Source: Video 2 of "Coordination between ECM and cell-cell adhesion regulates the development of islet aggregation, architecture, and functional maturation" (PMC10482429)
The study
The authors delete genes for cell-matrix and cell-cell adhesion in mouse pancreatic endocrine progenitors, and use imaging and gene expression profiling to ask how islets form and mature.

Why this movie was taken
It is the control for a comparison with explants lacking the matrix receptor integrin β1 in the endocrine lineage (filmed separately). An embryonic pancreas explant (labelled E16.5; the caption also says E15.5) from an Ngn3-Cre; Rosa26 mT/mG mouse was cultured for 24 h and then filmed. Green is membrane GFP in cells that expressed Ngn3-Cre and their descendants, the islet endocrine lineage; red is membrane tdTomato in all other cells. Single panel: a 3D reconstruction of confocal stacks (sections 2.5 µm apart, up to 80 µm deep) inside an orange bounding box. Stacks were taken every 10 min; the printed clock runs from 0 to about 26 h 40 min. Scale bar 100 µm.

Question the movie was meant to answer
How do endocrine-lineage cells behave over about a day in a control explant, in their position, movement and grouping relative to the surrounding tissue?

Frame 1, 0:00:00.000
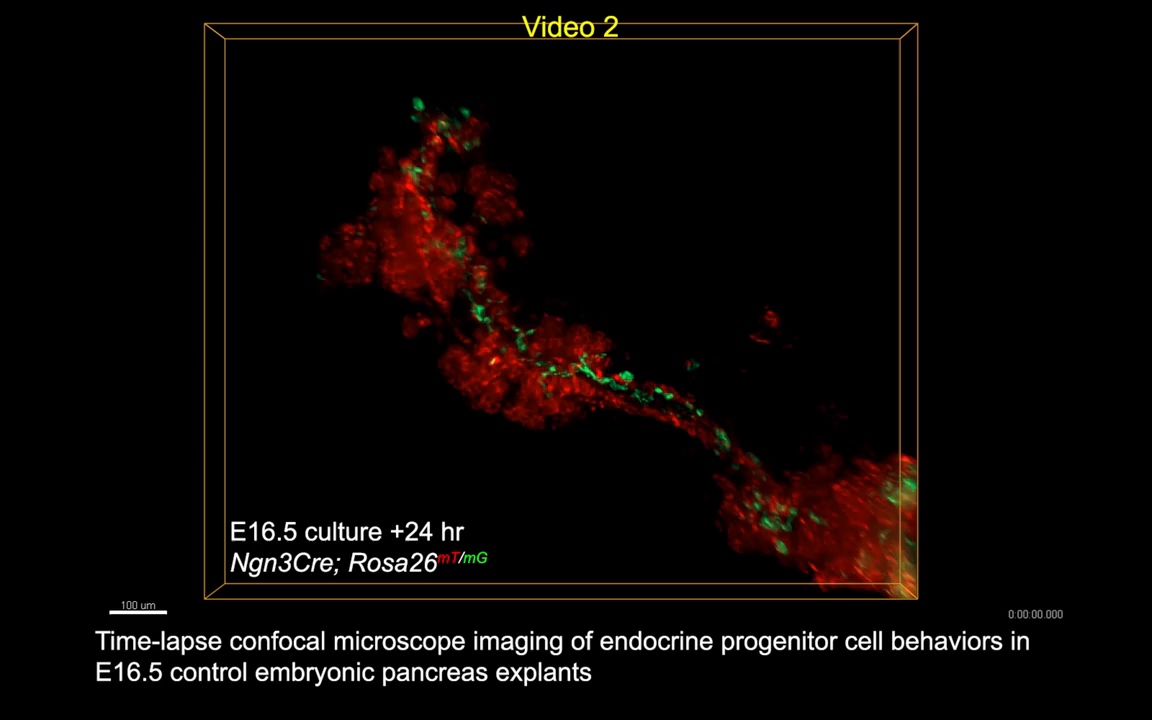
The explant is a branching pancreatic epithelium with its surrounding mesenchyme, and its islet lineage is still being assembled. At this stage, duct-like cords run through the core and acinar cells form lobes at the branch ends. From other work, scattered cells in the cords switch on Ngn3, leave the duct lining while staying close to it, and gather into islets alongside the ducts. Cre recombination permanently swaps membrane tdTomato for membrane GFP, so GFP marks Ngn3 descendants at any stage of maturity, not current Ngn3 expression. tdTomato pools acinar, ductal and mesenchymal cells. The control asks how these cells move and group when integrin β1 can still bind matrix.

The endocrine cells now form a broken chain along the axis of the tissue, including the narrow bridge between lobes, which probably follows a duct. The rounded, tdTomato-labelled lobes, probably acinar, contain few of them. Many GFP cells are single or in short strings, and several beside the middle lobes are drawn out with thin extensions, a shape that could reflect migration or squeezing along the cord. Small groups exist, but no large compact islet is evident in the well-resolved part. One frame cannot show whether cells are moving or where each was born.

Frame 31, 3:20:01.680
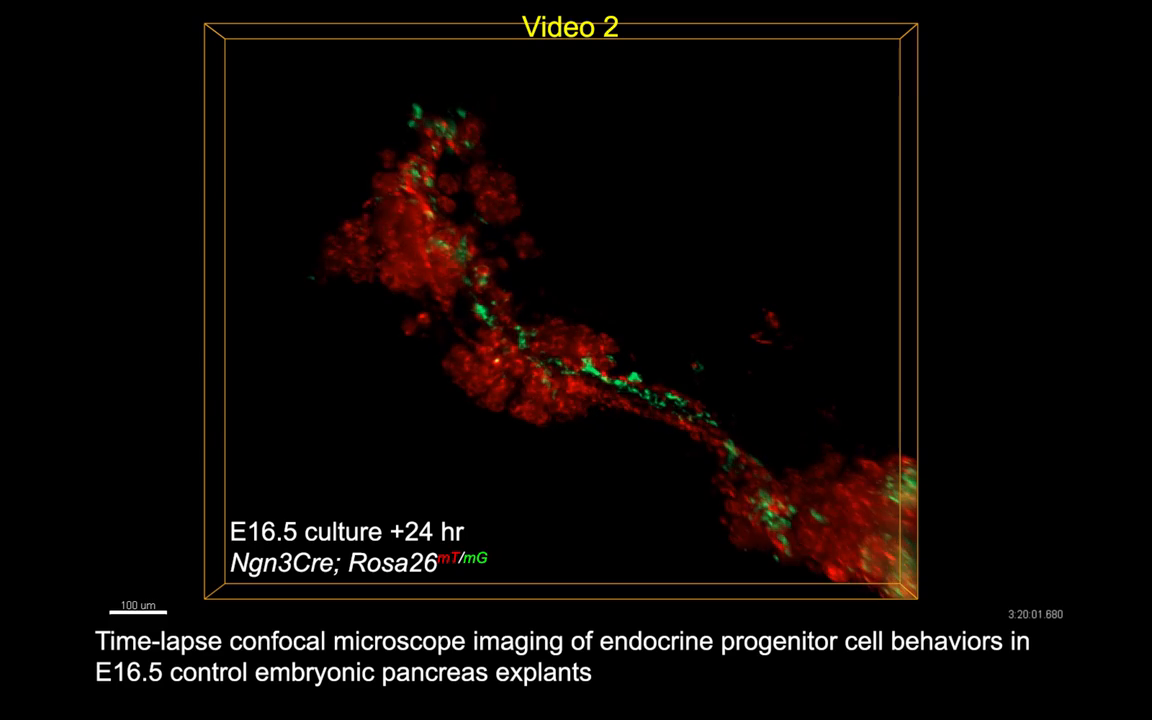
The endocrine cells are rearranging within the cords rather than dispersing into the lobes. On the bridge, cells that began as fairly separate beads have become a more crowded, streaky file, and those along its middle and far end have shifted by about 20–30 µm toward the large lobe. The tdTomato cord carries part of this: it has moved nearly as far along the middle of the bridge, but only about 5–12 µm near the far end, so the leading cells there probably also crawl, at several micrometres per hour. Beside the middle lobe, the drawn-out cells keep their position but remodel their outlines, consistent with active protrusion.

Where the bridge enters the large lobe, neighbouring GFP cells sit somewhat closer together, perhaps an early step in clustering, although cells overlapping in depth could look the same. The lineage otherwise keeps to its axial track. Attachment to matrix or to neighbours could hold it there, but this control alone cannot tell which. The tdTomato lobes change modestly.

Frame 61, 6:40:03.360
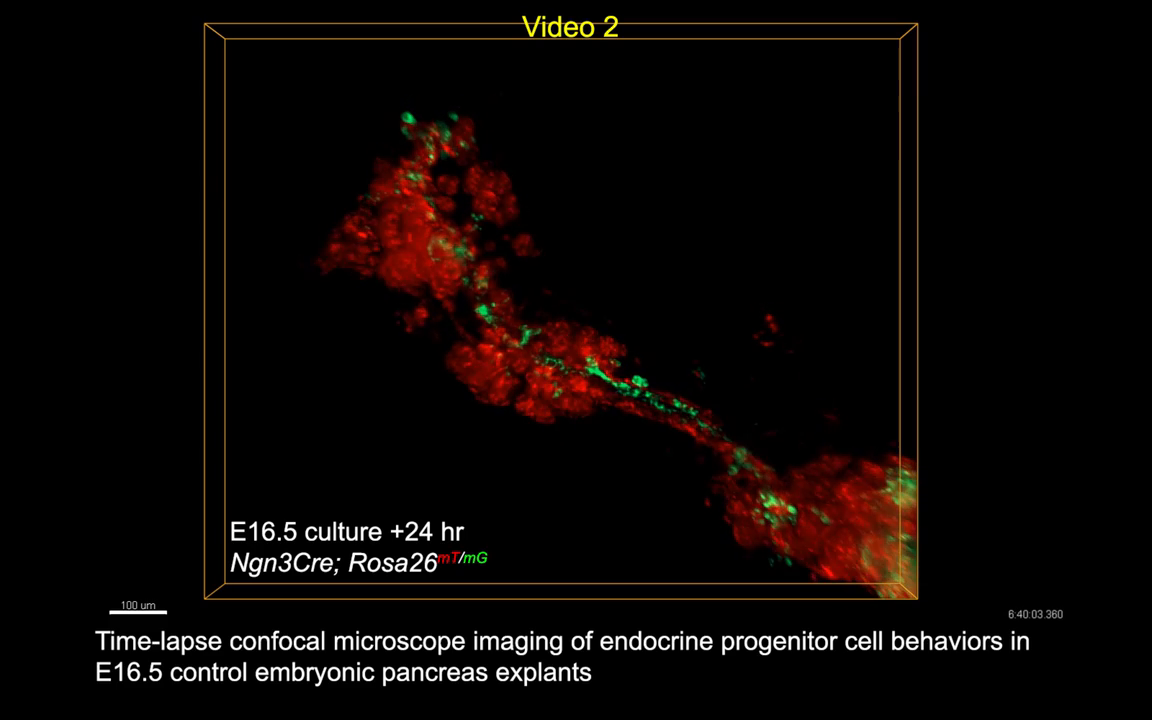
The endocrine cells mostly keep to the axial track while some of them tighten into small groups. The clearest case is in the large lobe just past the bridge. GFP cells there now form a denser, brighter knot, and those at the end of the bridge have moved roughly 20–30 µm toward it, less than 10 µm per hour. The tdTomato cord has moved about 11–16 µm the same way, so it carries around half of that shift, and crawling probably adds the rest. Neighbours probably meet this way and then hold on through cell-cell adhesion, though changes in depth could also brighten the knot.

Near the middle lobe, the bridge cells form a more continuous strand with a small rounded clump on its flank, so the lineage can group without leaving the cord. A few single GFP cells do leave: near the knot, small profiles now sit just outside the edge of the large lobe, perhaps crawling out into surrounding mesenchyme. At the outer tip, a GFP cell has rounded up. Beside a nearby lobe, a faint GFP patch has gradually become distinct. It could be cells moving into view or accumulating GFP after recent recombination.

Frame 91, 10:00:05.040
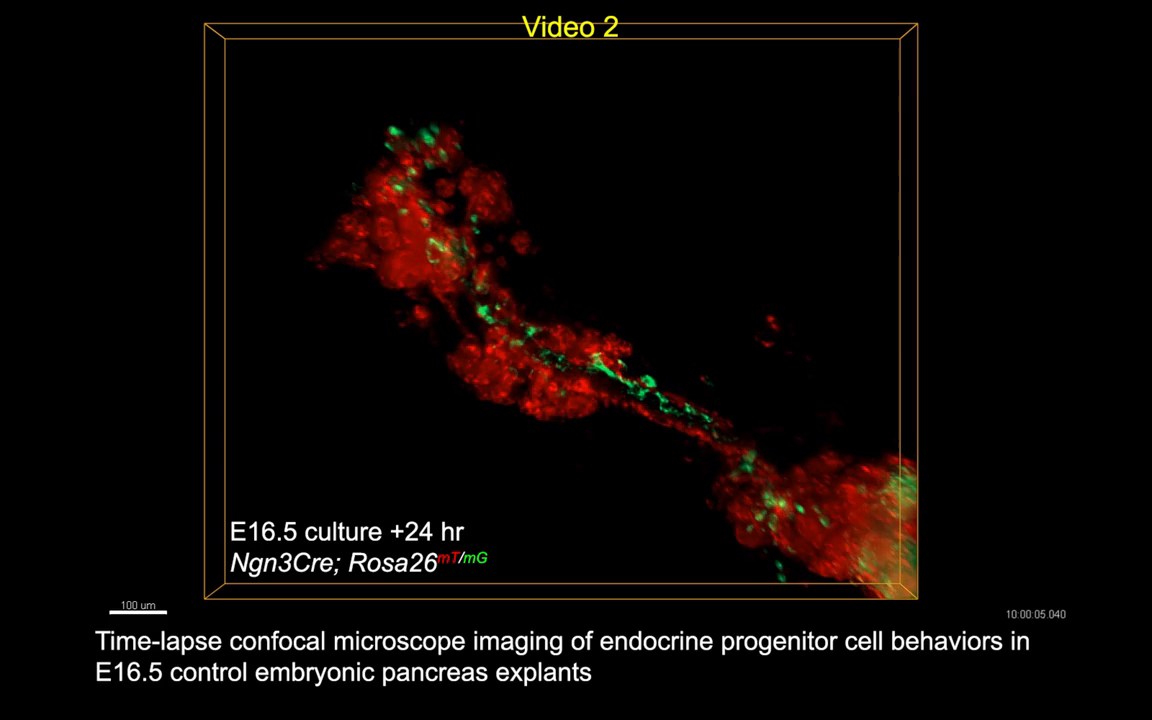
The endocrine cells keep changing neighbours, and their early groups differ in how well they hold. In the large lobe, the dense knot has loosened into a bright core with radiating arms and several separate GFP cells around it: cells there may be making and breaking contacts, although rotation of the lobe or changes in depth could also spread them apart in this view. Just behind it, the cells arriving from the bridge do the opposite and draw into one small clump.

A pair of GFP cells at the large lobe's edge has moved clear of the tissue, the leading one by about 30 µm in 3 h 20 min. These look like individual migrants entering sparse mesenchyme, though dying or shed cells are not excluded.

On the bridge, the strand and its flank clump persist, and tdTomato membranes flank the strand on both sides, suggesting that it runs inside the cord. Beside the middle lobe, a forked GFP profile has shortened, as if retracting its extensions. Beside the bulky tdTomato core of the upper lobe, GFP membranes now outline a ring roughly 30 µm across, perhaps the start of a group.

At the outer tip, GFP cells shift inward together with the tdTomato tip, so tissue movement probably explains most of their travel.

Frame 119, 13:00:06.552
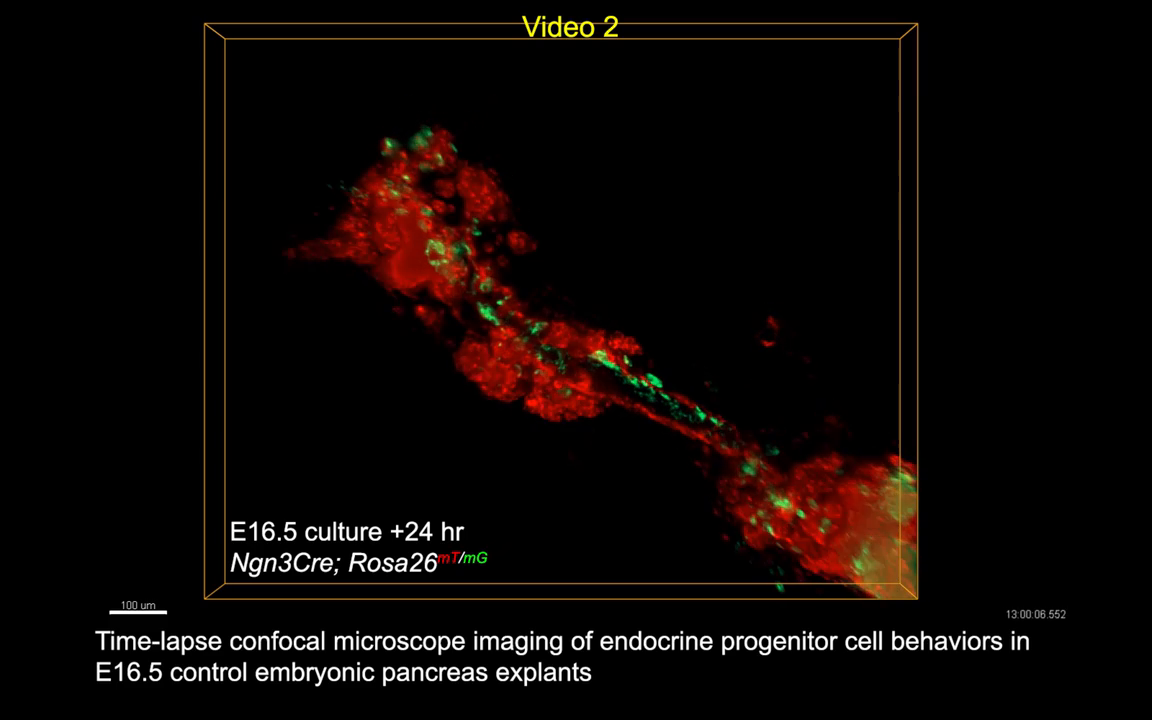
The endocrine cells keep advancing slowly along the axial track while reshaping within it. Bridge cells have moved roughly 20 µm toward the large lobe, two to three times as far as the tdTomato cord around them (about 5–8 µm), so crawling probably now contributes more than carriage by the tissue. The strand has resolved into shorter, thicker segments and compact cells, as neighbours probably loosen and remake junctions, while the flank clump flattens but stays attached. The tdTomato borders on either side look straighter, so tension along the cord may help align the cells.

At the end of the bridge, the arriving cells have packed into one compact clump about 20–25 µm across, the clearest small cluster so far. In the upper lobe, the GFP ring beside the bulky tdTomato core keeps its place and its membrane outlines become clearer, a second candidate cluster. At the deep imaged edge of the large lobe, a hazy GFP-rich mass has become rounded; it may be an islet-like aggregate, or tissue drifting into view.

A few GFP cells lie outside the epithelium: off the large lobe, beside the bridge's end, and at the upper lobe's margin. The outer-tip GFP cells shift inward by about 20–25 µm with the tissue, while a tdTomato projection, perhaps spreading mesenchyme, extends outward by roughly 40–50 µm.

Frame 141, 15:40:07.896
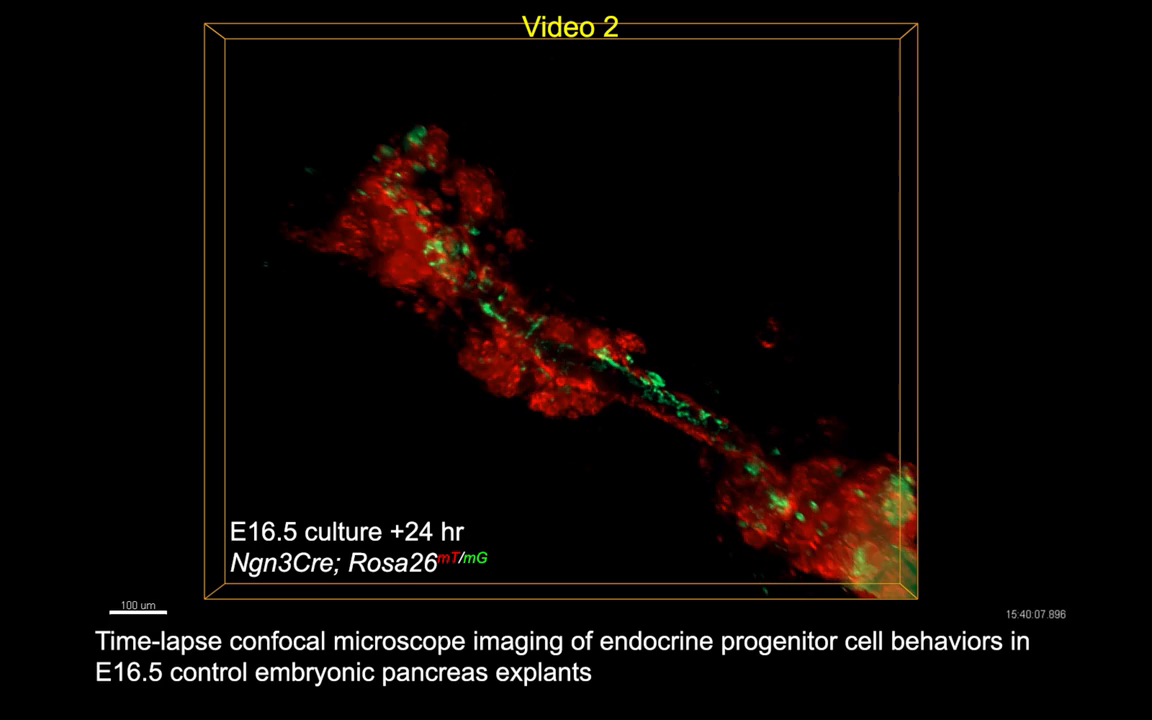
The endocrine cells renew their extensions and contacts, most of them within the axial track. Beside the middle lobe, a compact GFP cell stretches out again, sending a thin process along the axis, and a neighbour gradually becomes a narrow, oblique streak. The earlier shortening there was therefore probably one phase of repeated extension and retraction, likely driven by actin-based protrusion and changing adhesions; in zebrafish, clustering endocrine cells probe neighbours with similarly dynamic protrusions (PMC5818004).

On the bridge, the short segments give way to a mesh of adjoining membrane outlines. Its leading cells gain 10–15 µm on the large lobe while the cord moves about 5 µm, again consistent with slow crawling. The clump at the end of the bridge stays tight, and the upper GFP group stays beside the tdTomato core, with many of its membranes carrying both labels, as expected of recently recombined cells or of overlap in depth. The hazy deep mass in the large lobe now has a clear round outline.

A few GFP cells range well beyond the tissue, one lying about 85 µm from the upper lobe, so individual cells can leave the axis. The gap between the middle lobes darkens and its faint GFP mesh diminishes; cells may have left or shifted in depth. The outer tdTomato projection becomes fainter and more broken up, and stops advancing.

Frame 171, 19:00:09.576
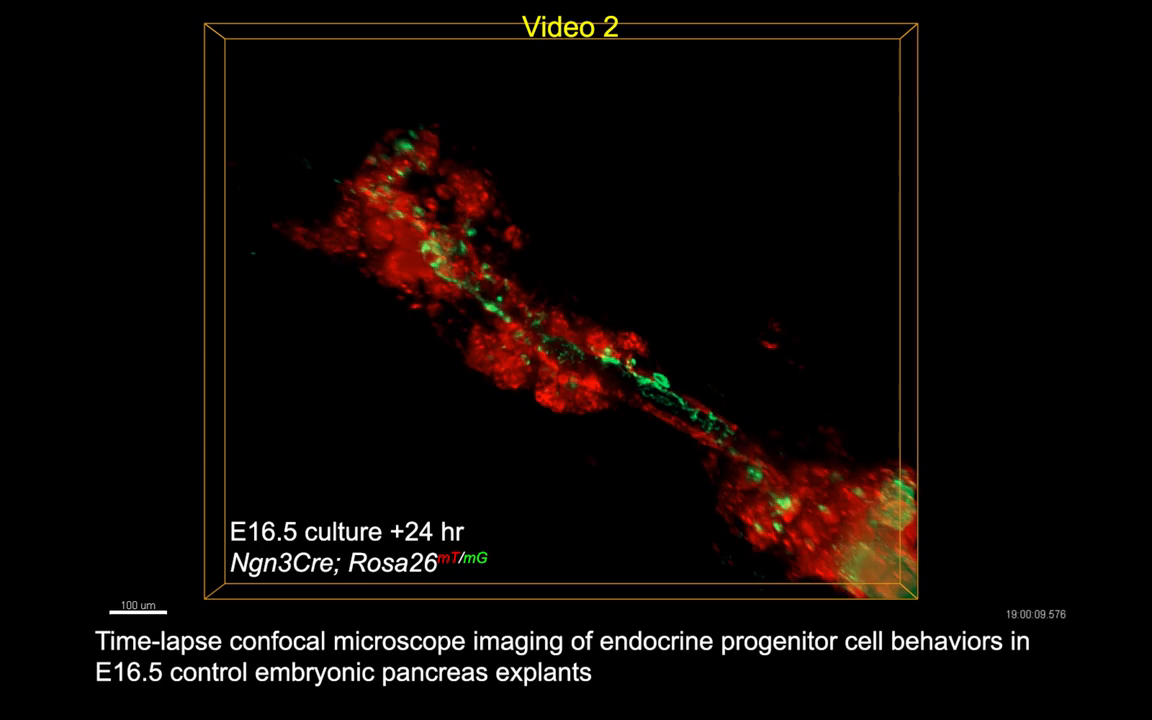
The endocrine cells are linking up along the track while the steadiest group grows. Beside the bulky tdTomato core, the upper GFP group keeps its place and its GFP-labelled area increases by about a quarter to a third, through cells joining, recent recombination or a shift in depth. From it, a thin GFP strand now runs toward the drawn-out cell beside the middle lobe, closing much of a former gap. It may be one long process or several stretched cells touching end to end.

The narrow oblique streak fades early in the interval, consistent with retraction or movement out of depth. The faint GFP mesh between the middle lobes returns, so its earlier loss probably was not cells leaving for good.

On the bridge, the flank clump opens into looped outlines and the leading cells move about 15–20 µm toward the large lobe. The tdTomato cord moves 9–12 µm with them, so the tissue now carries most of this. Deep in the large lobe, a second hazy GFP-rich mass takes shape beside the first; both may be islet-like aggregates, though they also drift in from the imaged edge. The outer-tip GFP cells move inward with their tdTomato neighbours, while the tdTomato projection extends again by roughly 30 µm.

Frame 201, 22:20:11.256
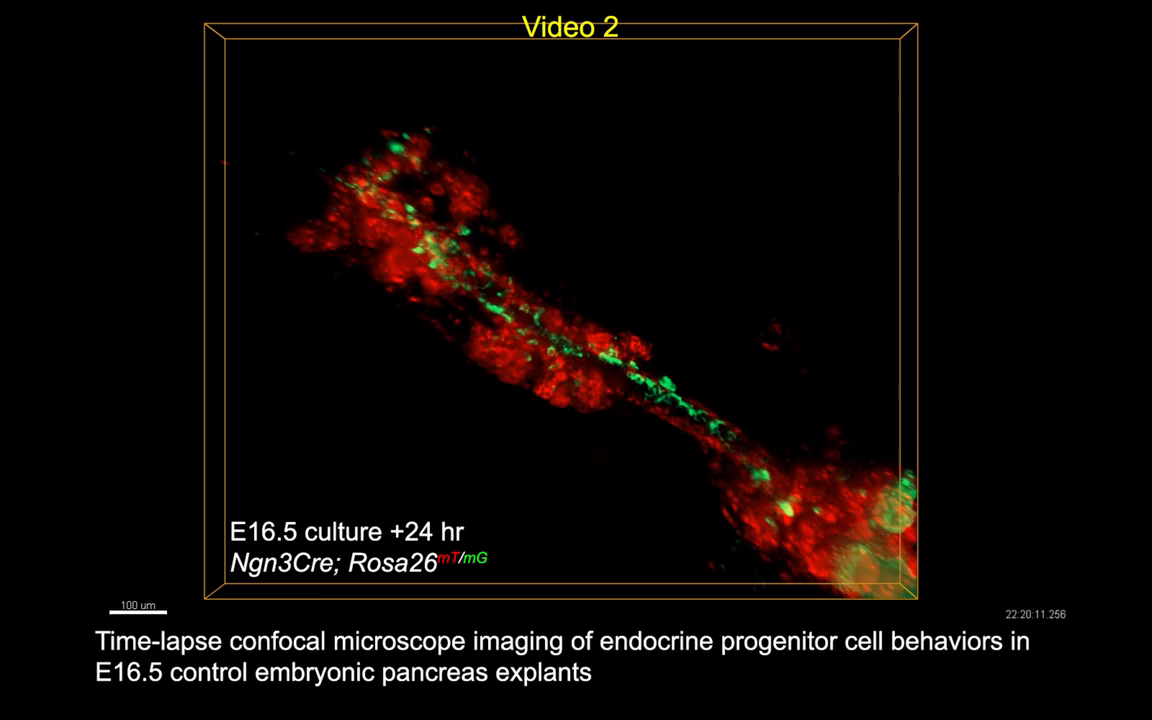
The endocrine cells keep exchanging contacts, and the link reported last time does not hold. The thin GFP strand between the upper group and the drawn-out cell beside the middle lobe thins and breaks early in the interval, leaving that cell stretched but separate, as expected if a process retracts or an end-to-end contact lets go. The upper group stays beside the tdTomato core, but its outline becomes an irregular cluster of bright cells: it is persistent in place, yet still loose inside.

On the bridge, the looped flank outlines close into compact cells and the mesh condenses into a thicker, beaded strand, probably as neighbours shorten and pack together. Its leading end moves only as far as the cord does, about 10 µm, so active advance toward the large lobe has stalled. In the large lobe, the clump at the end of the bridge enlarges and brightens, and the knot beyond it has condensed to a small, very bright core. Deeper in, the two hazy GFP-rich masses are now both distinct, each roughly 70–100 µm across, the best candidates for islet-like aggregates, though they are cut off at the imaged edge.

Between the middle lobes, the faint mesh becomes a clearer axial band, though a depth shift could contribute. The outer tdTomato projection pulls back by roughly 25 µm.

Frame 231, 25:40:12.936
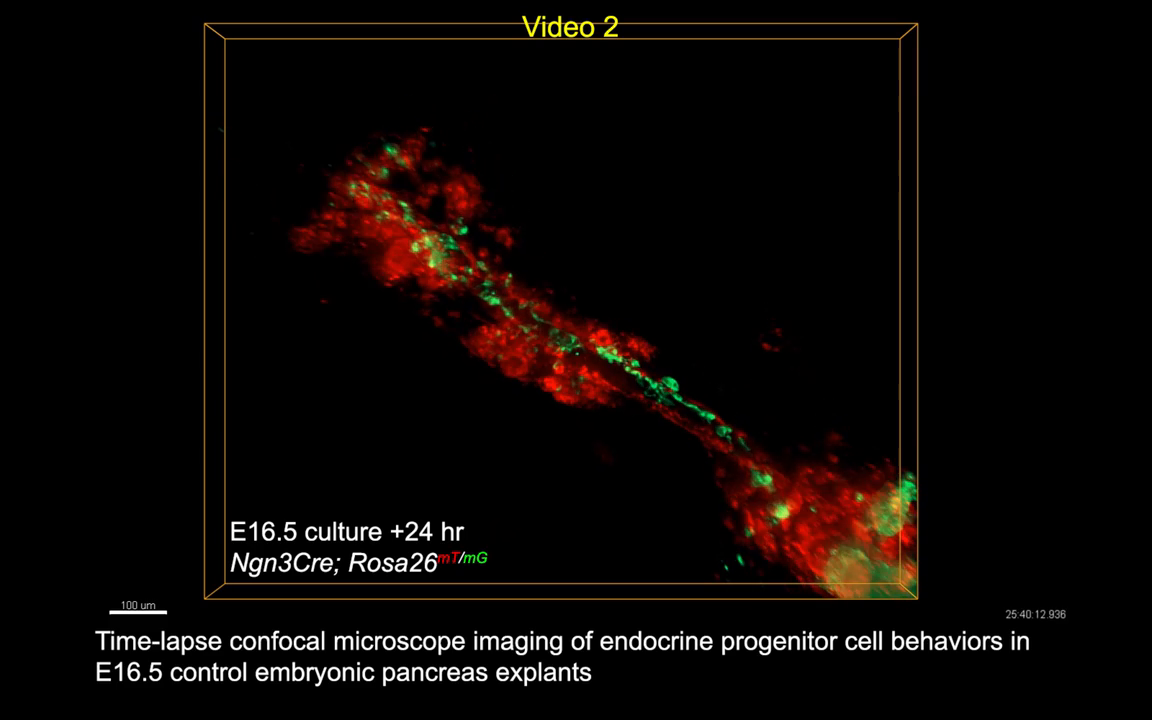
The endocrine lineage is drawing into short, dense groups joined by thin stretches. On the bridge, the beaded strand thins toward the large lobe into a slender line ending in a few compact cells, with one drawn-out cell now separate at the front, while the flank clump again shows a rounded, ring-like outline. Cells there are probably elongating along the cord or pulling away from one another, so the packing I described last time was temporary. The front has moved about 20 µm, roughly half of it with the cord.

Beside the middle lobe, the drawn-out cell gradually shortens and compact GFP profiles line up next to it, another retraction phase. Between the middle lobes, the axial band condenses into a denser patch and a thicker segment. The upper group keeps its place with a tighter core, though depth overlap could exaggerate this. The two compact groups in the large lobe persist, and one of the hazy deep masses elongates, so aggregates this large may still change shape.

A bright GFP cell appears outside the large lobe and moves about 25 µm further off, close to 10 µm per hour. So most control cells stay near the axis, trading contacts and grouping locally, while a few leave singly. Whether integrin β1 controls either behaviour needs the mutant comparison.

